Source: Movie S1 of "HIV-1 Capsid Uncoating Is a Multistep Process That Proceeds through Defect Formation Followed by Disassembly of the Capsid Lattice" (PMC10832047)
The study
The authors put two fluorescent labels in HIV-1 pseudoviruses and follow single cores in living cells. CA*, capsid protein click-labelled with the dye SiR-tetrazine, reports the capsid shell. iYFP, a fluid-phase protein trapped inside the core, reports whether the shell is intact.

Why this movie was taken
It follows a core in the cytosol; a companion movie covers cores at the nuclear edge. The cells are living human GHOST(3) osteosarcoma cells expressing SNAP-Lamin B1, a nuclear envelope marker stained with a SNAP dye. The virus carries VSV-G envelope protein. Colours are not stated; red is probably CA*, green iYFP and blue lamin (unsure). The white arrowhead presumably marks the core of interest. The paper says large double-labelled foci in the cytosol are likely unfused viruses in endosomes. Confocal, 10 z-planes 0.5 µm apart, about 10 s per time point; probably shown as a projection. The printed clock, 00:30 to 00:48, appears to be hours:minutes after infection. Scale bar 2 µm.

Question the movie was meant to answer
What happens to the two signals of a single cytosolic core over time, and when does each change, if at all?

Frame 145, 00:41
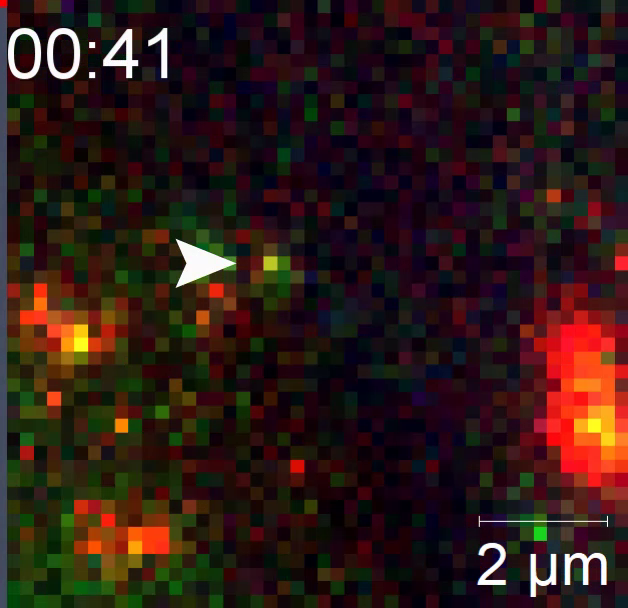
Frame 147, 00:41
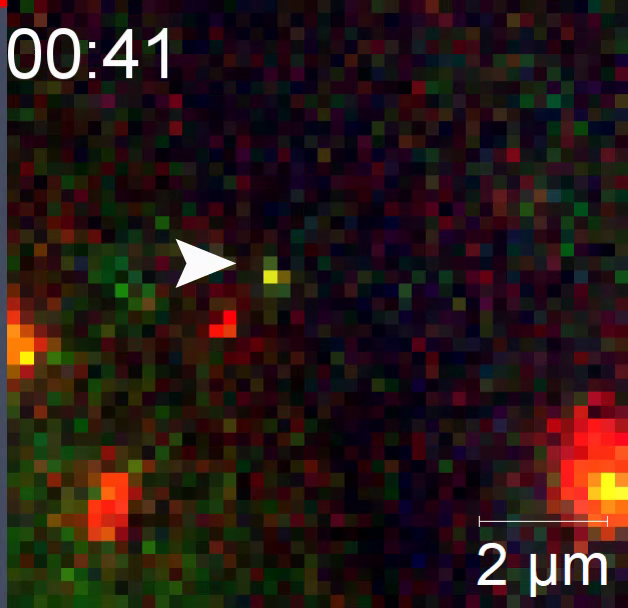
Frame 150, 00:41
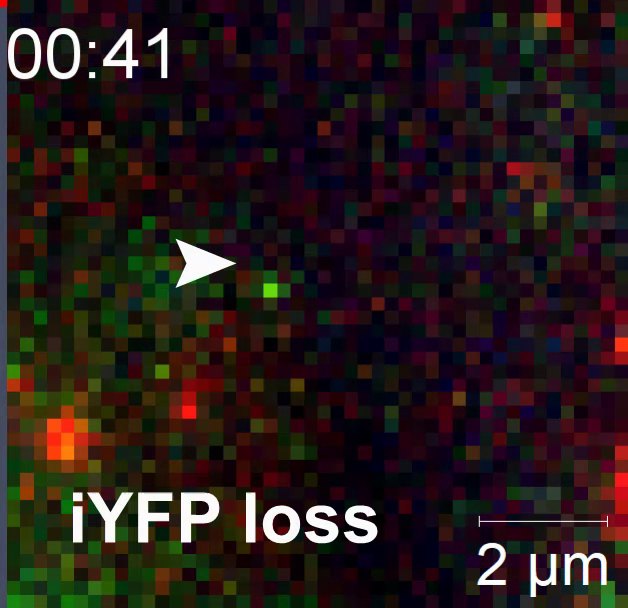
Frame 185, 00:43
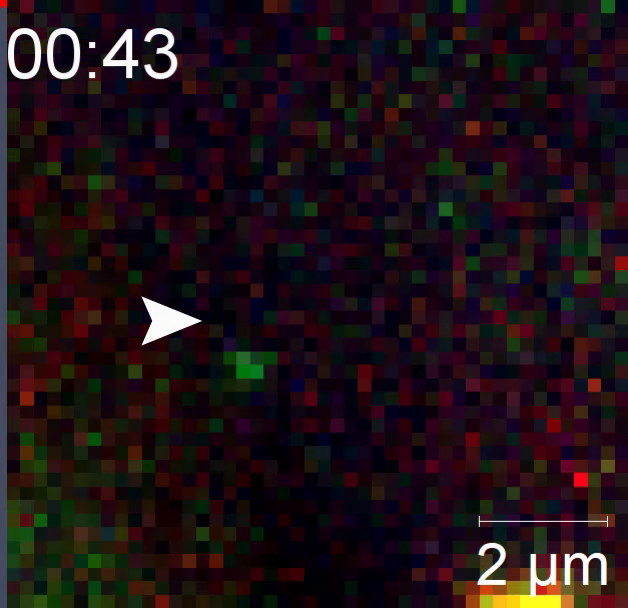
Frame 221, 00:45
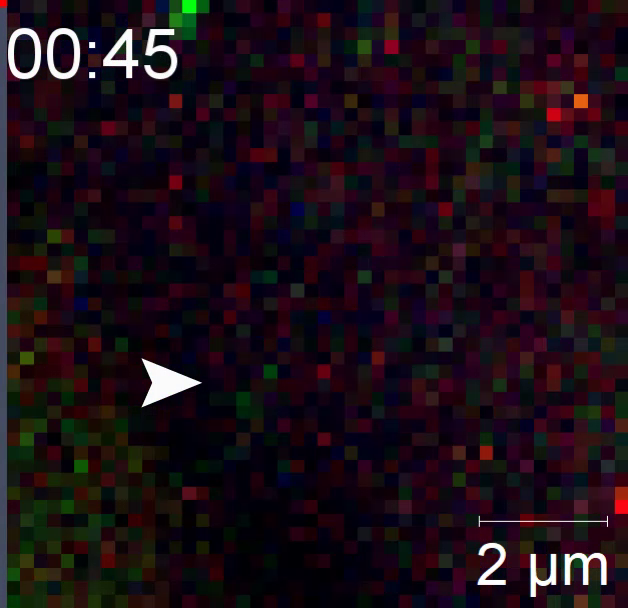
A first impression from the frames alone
Long-lived open intermediate: the shell keeps its CA* for over two minutes after losing iYFP, then fades within about a minute. Seen: iYFP drops near 00:41 while a compact CA* spot stays similarly bright to about 00:43-00:44, then dims and is lost by about 00:45. A plateau followed by a short fade differs from simple first-order decay starting at the breach. Inference: a locally opened but stabilised lattice (host factors, nucleic acid inside, or one surviving region) may need a second trigger before it collapses. The background asks when each signal changes but does not predict a plateau. This is one dim core.

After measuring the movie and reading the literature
HIV shell lingers briefly after springing a leak
In one HIV core followed inside a living cell, the trapped marker leaked out within about half a minute while the labelled shell stayed about as bright for roughly another one and a half to three minutes before fading, a delay that the authors already plot and report.

The test that would settle the shape of loss, aligning many cytosolic cores on iYFP loss, cannot be run: the movies hold one cytosolic core. What follows rests on that core and one at the nuclear pore. The legend and Fig 3 show that green is capsid (CA*) and red is iYFP.

In the cytosolic core, red falls to background in 20-30 s at about 41.8-42.3 min. Green does not fall with it: 556 ± 115 (SD) before, 566 ± 32 (SEM) from 41.8 to 43.0 min, 349 ± 34 at 44.0-44.6, 148 ± 17 at 45.2-45.6 and near background after 45.7. Its early slope is indistinguishable from zero, and models with a delay beat decay from the breach in two apertures. The durations are less certain. A narrow aperture gives a plateau of about 1.5-2 min and a fade lasting minutes, against the first reader's numbers; a wide one gives nearly 3 min and a fade under a minute, where a single abrupt loss fits only slightly worse. Bleaching and saturation do not explain the plateau. Movement out of the imaged slab could still contribute to the fade: the spot spreads slightly late and some background dims, though another green spot stays visible.

The core at the nuclear pore behaves alike, with a delay of about 130-143 s. So 2 of 2 measured cores show it. A nuclear movie was too coarsely sampled to test, and the authors' nuclear average instead declines gradually from iYFP loss.

The simplest reading is the authors' own: a small defect releases iYFP, the lattice persists in an open state, then disassembles. Fig 3B plots this very trace, the text reports a 2-min cytosolic lag across 17 cores, and the Discussion and Fig 9 describe the open intermediate. Earlier cell-free work saw a short dwell then lattice loss; earlier cell work saw a capsid probe lost in about 2 min.

What remains is a modest contrast. The authors' cell-free average falls at once, with a 24-s half-time, whereas these two cores stay flat first. That could mean cytosolic stabilisation, a second rate-limiting step, lattice loss that accelerates as a hole grows, or the choice of representative cores. No second trigger, host factor or nucleic acid was tested in the cytosol; blocking reverse transcription left the lag unchanged, but only in nuclear cores. This is the movie's intended result, already plotted and quantified.

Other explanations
1. Decay beginning at the breach, hidden by noise (about 10%). Against: worse AICc in both apertures and no simulated match. For: single core, assumed noise model.
2. Core leaving the imaged slab or focus, producing the fade (about 10-15%, not excluded). For: a Gaussian fall fits as well as any; the spot is more spread late (centre fraction 0.31 to 0.22); lower-left green background falls at 43-44 min. Against: right-hand background nearly stable; another green spot stays visible from 45 to 48 min; the core does not return. The raw z-planes needed to settle this are not available. It concerns the fade, not the plateau.
3. One abrupt late loss instead of a fade: rejected in 3x3 (305.5 against 266.6), only about 5 AICc worse in 5x5.
4. Photobleaching (under 5%): green averages about the same for 12 min, then vanishes.
5. Saturation making a false plateau (under 5%): peak pixels 121-231 from 42.0 to 43.8 min.
6. iYFP dimming rather than release (under 5%): not testable in this movie.

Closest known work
Nearest: the source paper PMC10832047 (opened), same core, lag and two-step claim; missing only a plateau-versus-decay test of cytosolic traces.
PMC6039174 (Márquez 2018, opened): in vitro GFP release, then the CypA-paint capsid signal decays 'within a short dwell time', half-life about 70-100 s. Same sequence; cell-free, indirect CA label. It says largely intact open states should not exist unless stabilised by host proteins.
PMC4913920 (Francis 2016, opened): cores in cells lose CypA-DsRed in one step of about 2 min; no lag after a content marker in the passages read.
PMC13345633 (2026, opened): broken, content-free capsids stay at the NPC under lenacapavir; drug-stabilised.
Left as new: only the fitted shape of one cytosolic and one NPC trace.

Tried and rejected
Single exponential, linear and floor-clipped loss from the breach; single step (rejected in 3x3, weakly in 5x5). Saturation, repeated frames, bleaching, empty-position and shifted-track nulls. Focus loss is not fully rejected for the fade. A first control-spot measurement was contaminated by clock text and replaced. Tracking near the arrowhead at frames 143-147 was wrong and re-measured. Early frames use a local-maximum search and the last frames a fixed position, which may sharpen the 3x3 fall slightly.

